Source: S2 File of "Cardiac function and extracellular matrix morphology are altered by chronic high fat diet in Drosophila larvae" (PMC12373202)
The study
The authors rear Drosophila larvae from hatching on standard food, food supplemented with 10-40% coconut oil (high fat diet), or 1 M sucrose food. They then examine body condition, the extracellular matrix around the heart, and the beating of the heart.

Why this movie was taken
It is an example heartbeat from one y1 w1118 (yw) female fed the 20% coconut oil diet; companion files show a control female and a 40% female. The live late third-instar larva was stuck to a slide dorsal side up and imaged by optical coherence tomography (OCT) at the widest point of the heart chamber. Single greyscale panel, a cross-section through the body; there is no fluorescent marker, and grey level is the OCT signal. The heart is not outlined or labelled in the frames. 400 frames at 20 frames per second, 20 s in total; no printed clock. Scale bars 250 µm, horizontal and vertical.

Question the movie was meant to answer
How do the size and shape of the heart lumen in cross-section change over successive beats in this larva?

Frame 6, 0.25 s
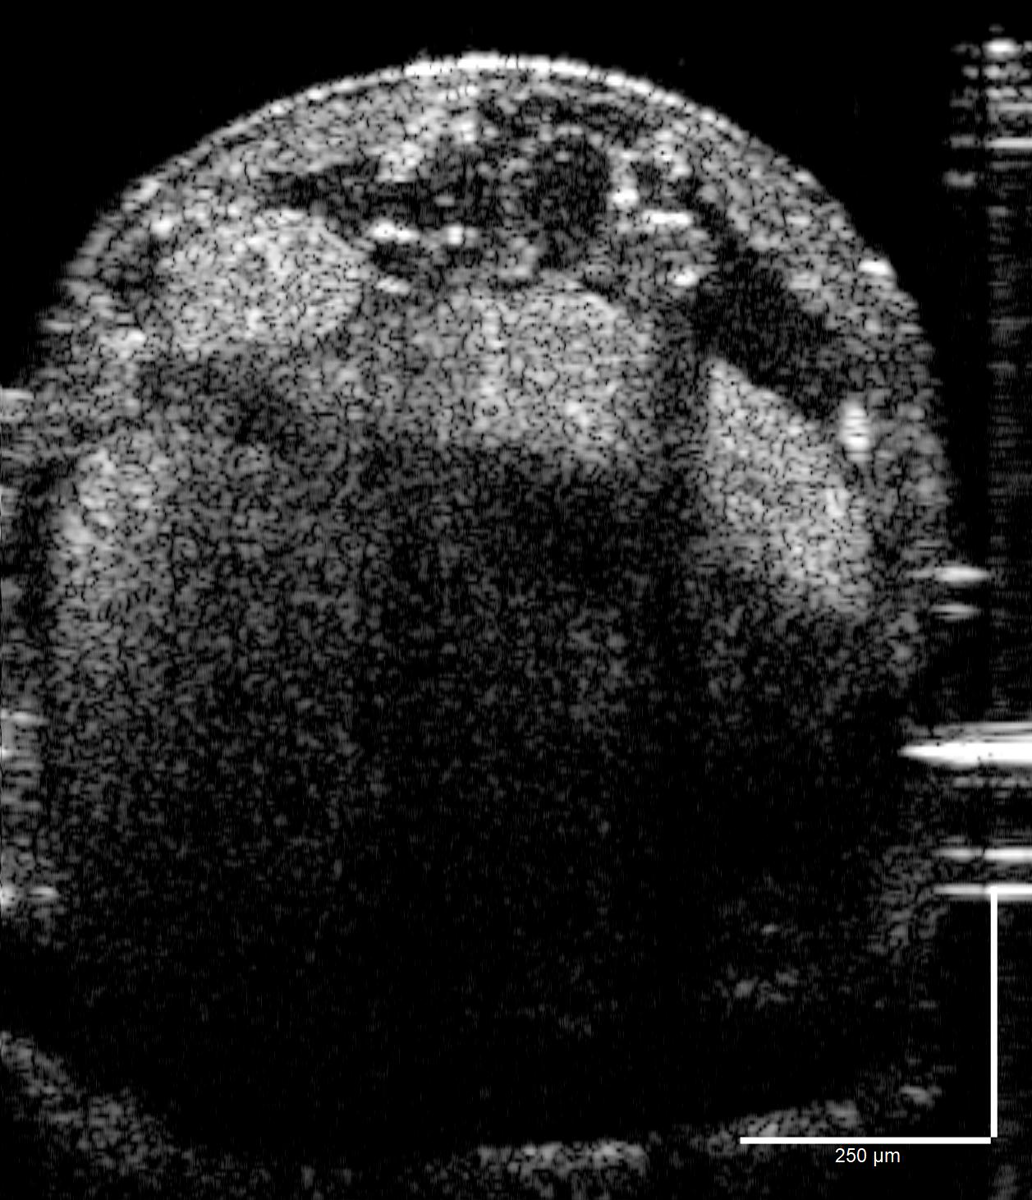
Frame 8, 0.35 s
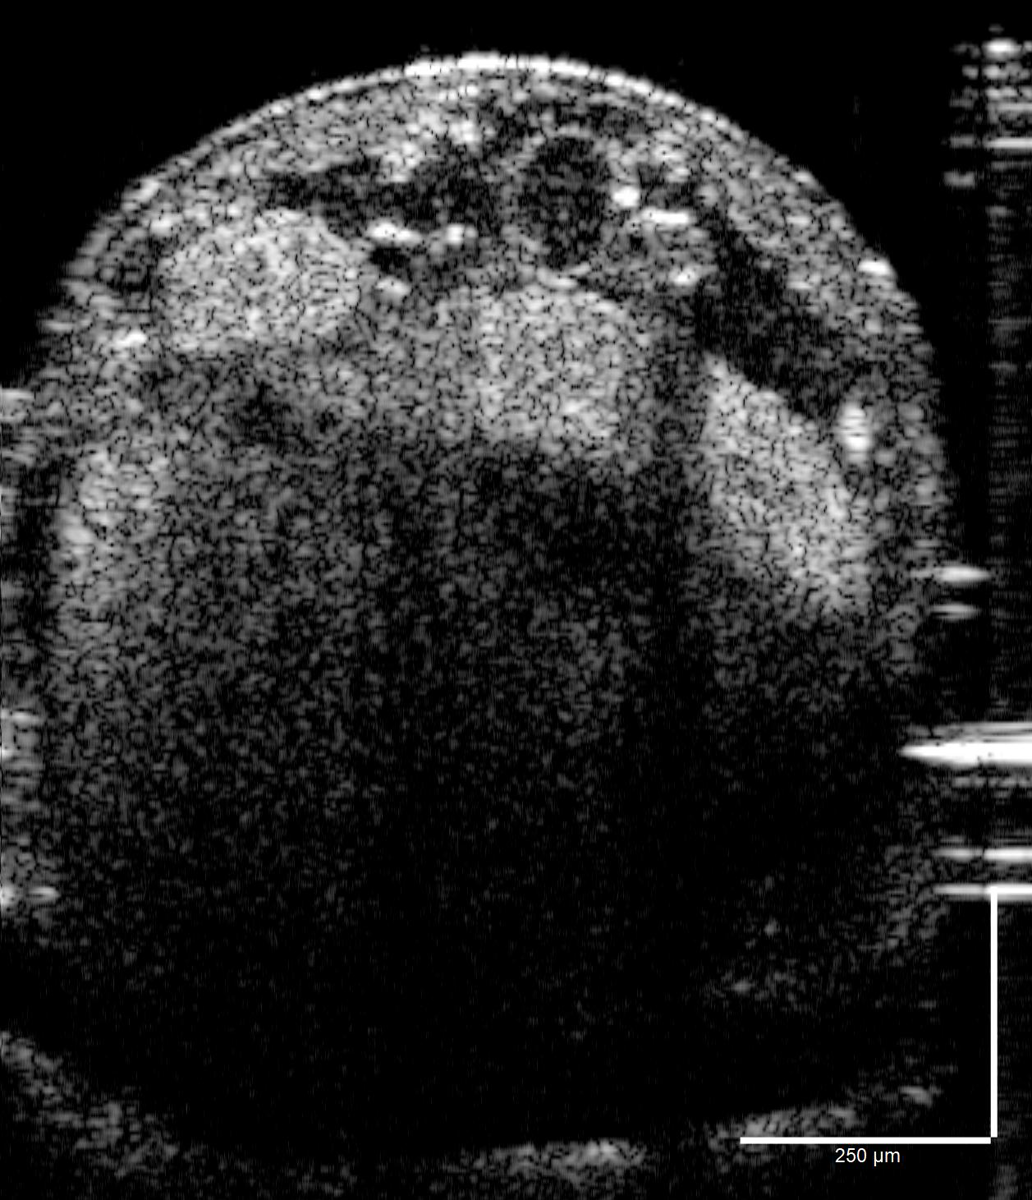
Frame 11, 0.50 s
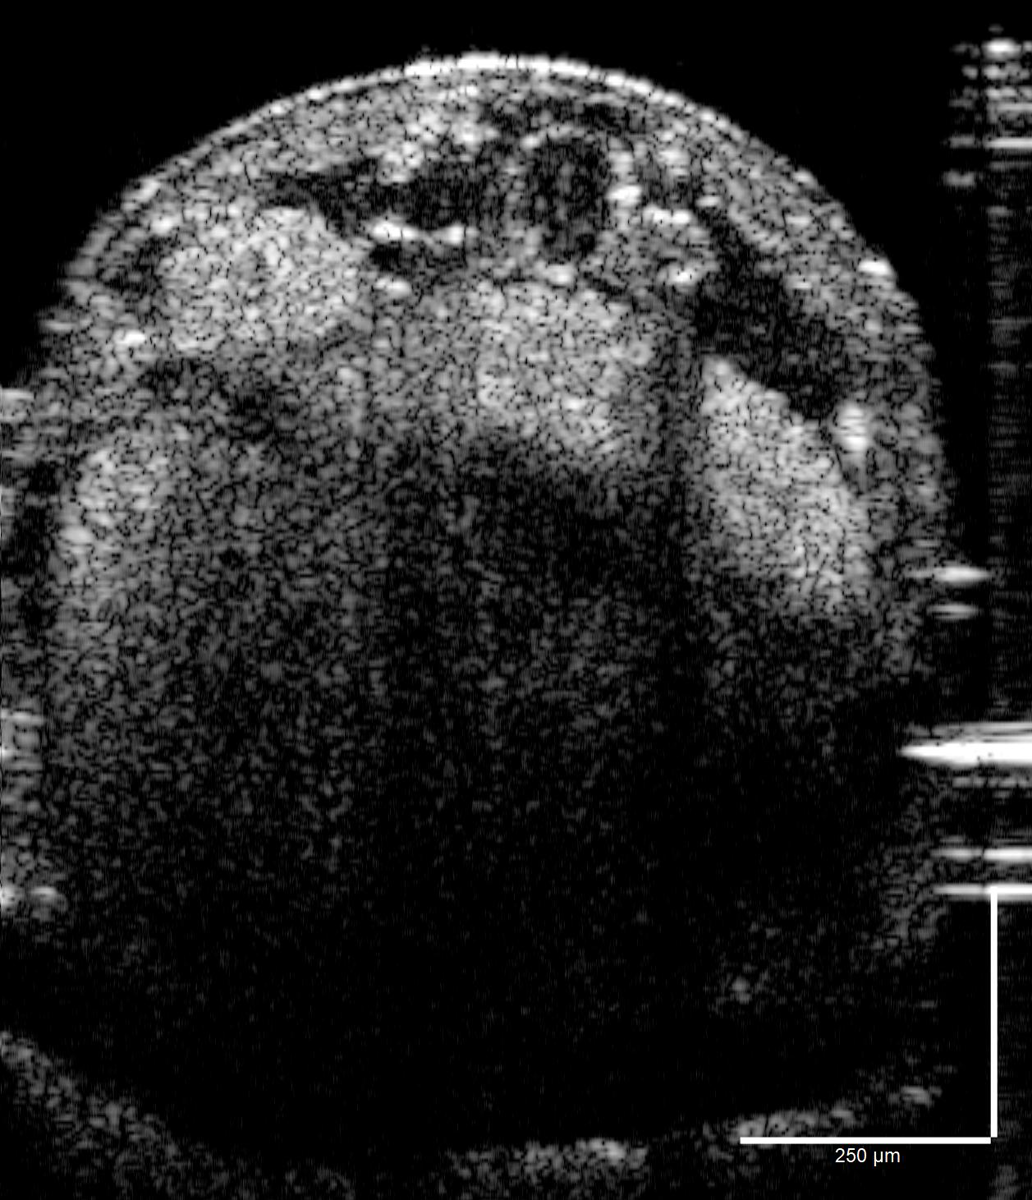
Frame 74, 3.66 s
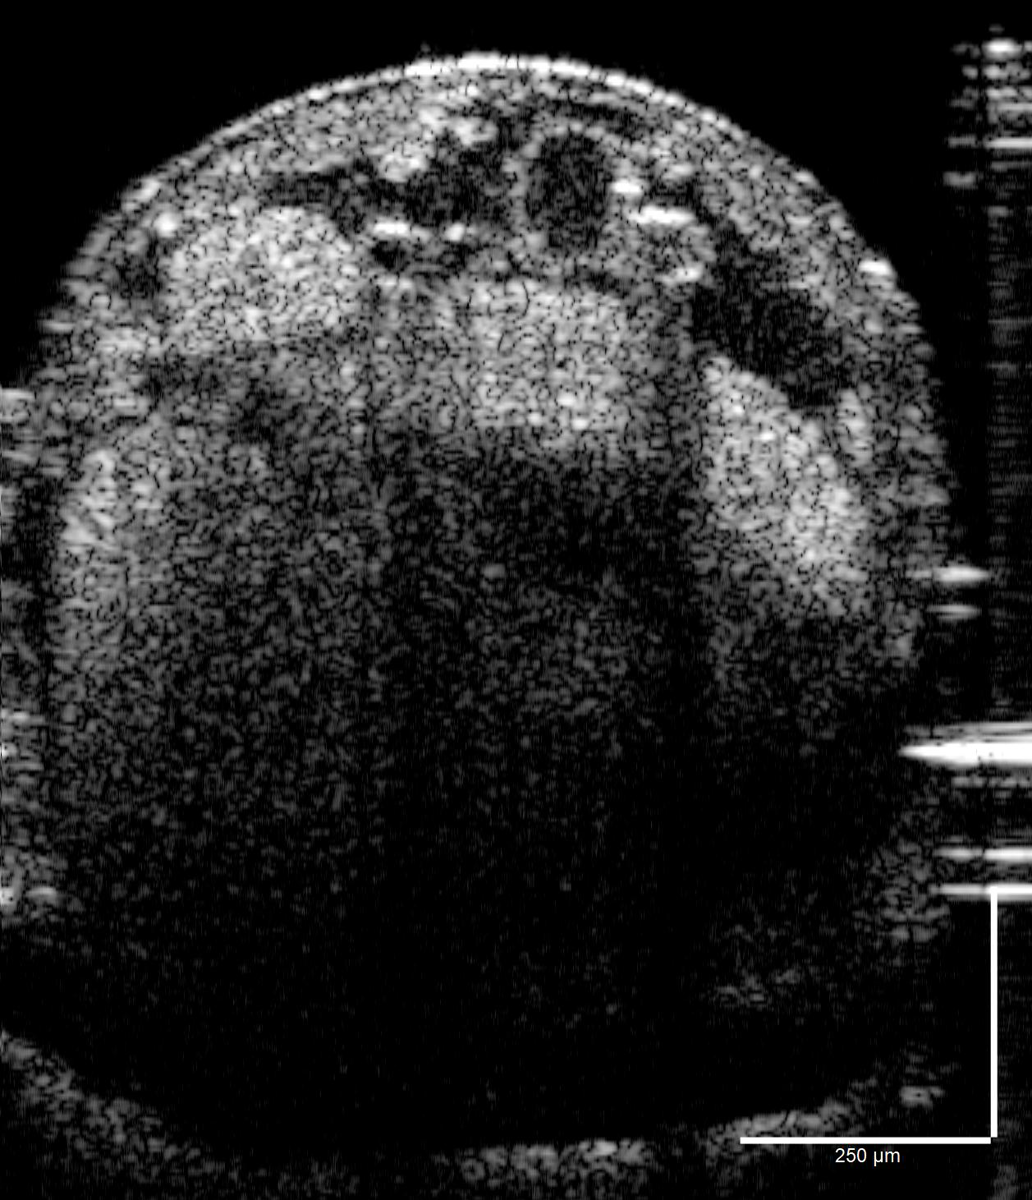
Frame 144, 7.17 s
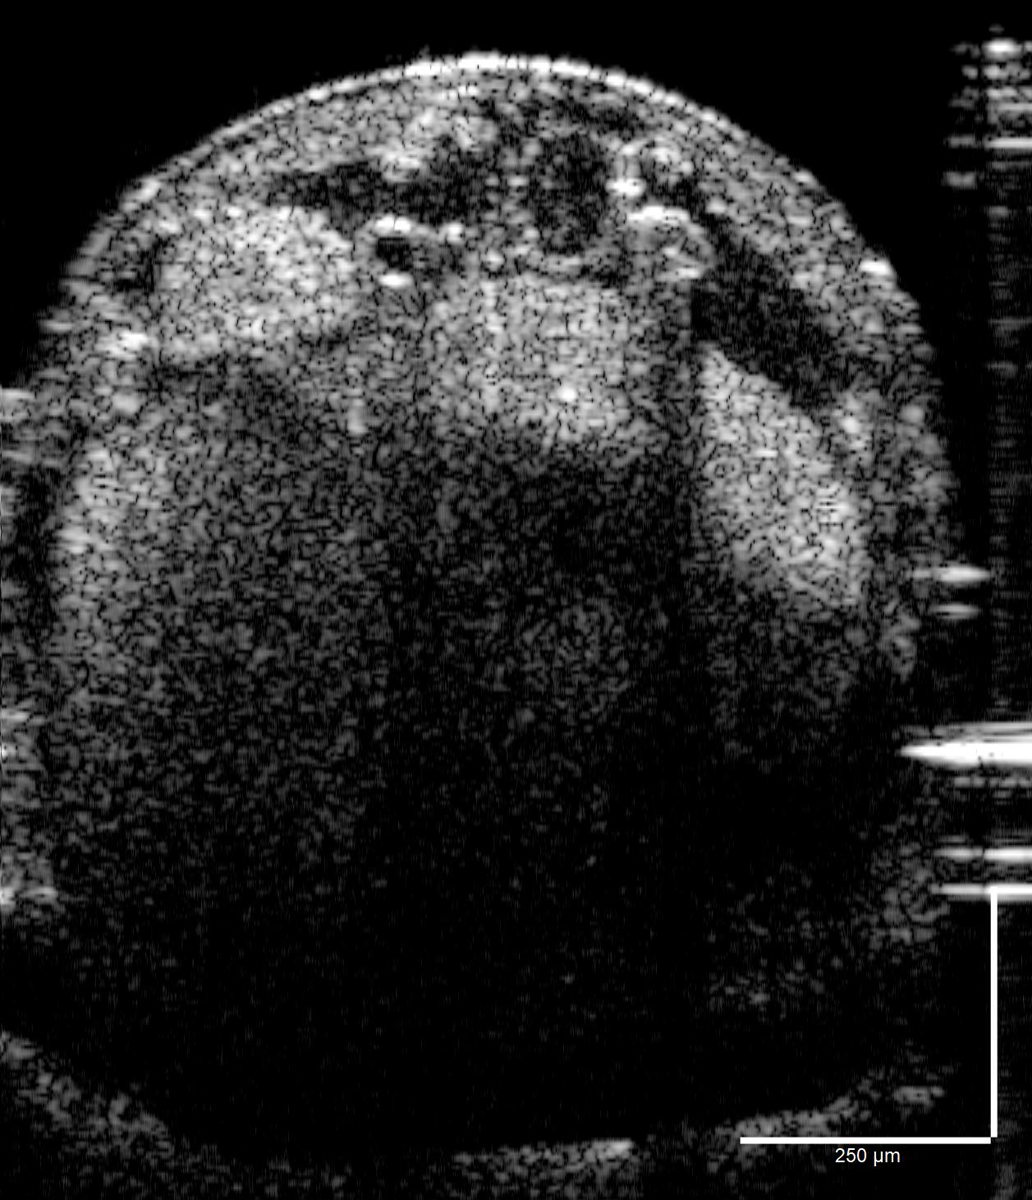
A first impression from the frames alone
In the second slow narrowing, scattering material fills the floor of the lumen while the cleft beneath stays at nearly the same depth. Seen: from about 4.6 to 5.85 s the kymograph shows a diffuse scattering wedge growing up from the ventral wall into the lumen, then vanishing within a few tenths of a second. The dark cleft marking the outer side of the wall rises far less than the inner edge. The wall therefore seems to thicken or gain a second layer, which differs from the earlier reading that the ventral wall is simply pushed in. Smaller diffuse thickenings appear near 1.8 s and 7.7 s. Known: ostial and valve cells lie in the heart wall and can project into the lumen. Inference: a valve or ostial lip, a wall fold, or a more contracted neighbouring segment may be crossing the plane. If so, the 14% loss of area is partly a change in what is sectioned and not all tonic contraction.

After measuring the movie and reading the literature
Heart-floor "wedge" is mostly the sidewall moving inward
In one fat-fed fly larva, bright material that seems to grow from the floor of the heart for about a second is mostly the lower-right heart wall moving about 11 micrometres inward and becoming locally thicker, exaggerated two- to threefold because the line sampled grazes that sloping wall.

One larva, one imaging plane and three slow episodes are the whole sample. The first reader saw scattering grow from the floor of the heart while the cleft beneath stayed put, and proposed a valve, fold or neighbouring segment crossing the plane. Whether the heart slid along its own axis cannot be tested in this movie.

The scattering is real. Grey level just inside the resting lower-right wall rises from 80 to about 110 and returns to 84, with steady cuticle and lumen core; similar episodes occur at frames 34-42 and 152-166. Its shape is mostly geometry. In the named episode the wall moves 10-11.5 px perpendicular to itself at 5 of 5 columns, but a vertical line records 11 px on the flat part and 23-31 px where the wall slopes, near the kymograph line. The frames show a continuous rim swinging inward without a separate strand, and the lumen shifts left.

The cleft is not fixed: its upper margin rises at least 3 px at 9 of 9 angles in 3 of 3 events. Yet the reader is right that the inner edge moves more, 14 px against 9, so wall plus attached tissue grows from 18 to 25 px. That thickness exceeds every equal-length ordinary window at 5 of 9 angles here and 6 of 9 in the first episode, but 0 of 9 in the third. The cross-sectional area of the band exceeds the ordinary range at 0 of 9 angles in all three. A wall drawn to a smaller radius with its tissue conserved would do this; extra material is allowed but not required.

The control larva offers a partial parallel. Its ventral wall rises in 56 of 63 beats, and in 56 of those 56 the granular tissue stays within 2 px. The outer layer follows 70-79% of the way and the gap behind the wall widens at 3 of 3 readable columns. Layers separating as the wall contracts is thus ordinary there, though the anatomy may differ and the share followed here is lower, 64%. Slow lower-right dips of similar size occur in the 40% movie; the control could not be tested for them.

Neighbouring structures keep their match to the pre-event image, so the body did not move. The heart alone might have: lengthwise shortening occurs in 13 of 60 normal larvae. I keep that at about one in five. The source paper describes this larva as contracting incompletely and high-fat hearts as contracting unevenly, and outlines only the lumen. What remains is a caution about grazing kymograph lines and one example of uneven contraction.

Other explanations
1. Heart slides lengthwise so a narrower level, wall fold or ostium enters the plane (about 20%). For: lengthwise shortening contractions in 13 of 60 normal larvae and lateral ostia (PMC3003684); one-sided change; roof moves 3-4 px left and lumen centroid 7 px; unusual thickness in 2 of 3 events. Against: no separate flap; band area not above ordinary range; neighbouring body structures keep their pre-event match (right side r 0.956-0.971, left 0.948-0.973, cuticle 0.996-0.997; medians 0.956, 0.928, 0.992). Neighbours rule against body movement only, not heart sliding.
2. Aorta-chamber valve cell entering the plane (about 2%). Against: it sits at the aorta-chamber border (PMC11925464), the scan is at the widest point, no intraluminal body seen.
3. Whole-body movement or drift (about 4%). Against: cuticle shift 0 and right landmark under 1 px in event 2; granular tissue shifts up to 2 px.
4. OCT gain, shadow or speckle (about 4%). Against: 3 episodes with steady cuticle, lumen core and deep tissue grey.

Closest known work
Nearest: PMC12373202 (source; passages and Fig 7 opened): same larva and diet, uneven and incomplete contraction; no wall layers or slow episodes.
PMC3003684 (passages opened): OCT of third-instar hearts, lengthwise shortening contractions in 13 of 60 normal larvae and lateral ostia; en-face view, no cross-sectional wall thickening found in the passages.
PMC10710430 (passages opened): cross-sectional video of fly hearts, larvae at A7; measures lumen, not outer wall margin, in the passages.
PMC11925464 (passages opened): larval valve cells narrow the lumen, but at the aorta-chamber border.
Left as new: only the trace of this one-sided thickening in one larva; a small addition.

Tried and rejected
First area trace leaked through the left wall; first polar trace had spikes near 90 deg; both replaced by sustained-edge tracing. Column-wise cleft tracing failed at x below 592. Per-frame regression of cleft on inner edge gave slopes near 0: taken at face value this supports the reader's fixed cleft, but outliers dominate; window medians were used instead. Two calls failed in code (10, 14). Control edge calls in a check mislocated the rim; a check mislocated its tissue top (median -10.5 px), corrected in a check. A row-based lateral trace in a check failed on speckle. Slow-excursion tracing finds the visible episodes here but fails in the control because the heart drifts. The earlier claim that the control is the same decoupling was narrowed: its outer layer moves too.

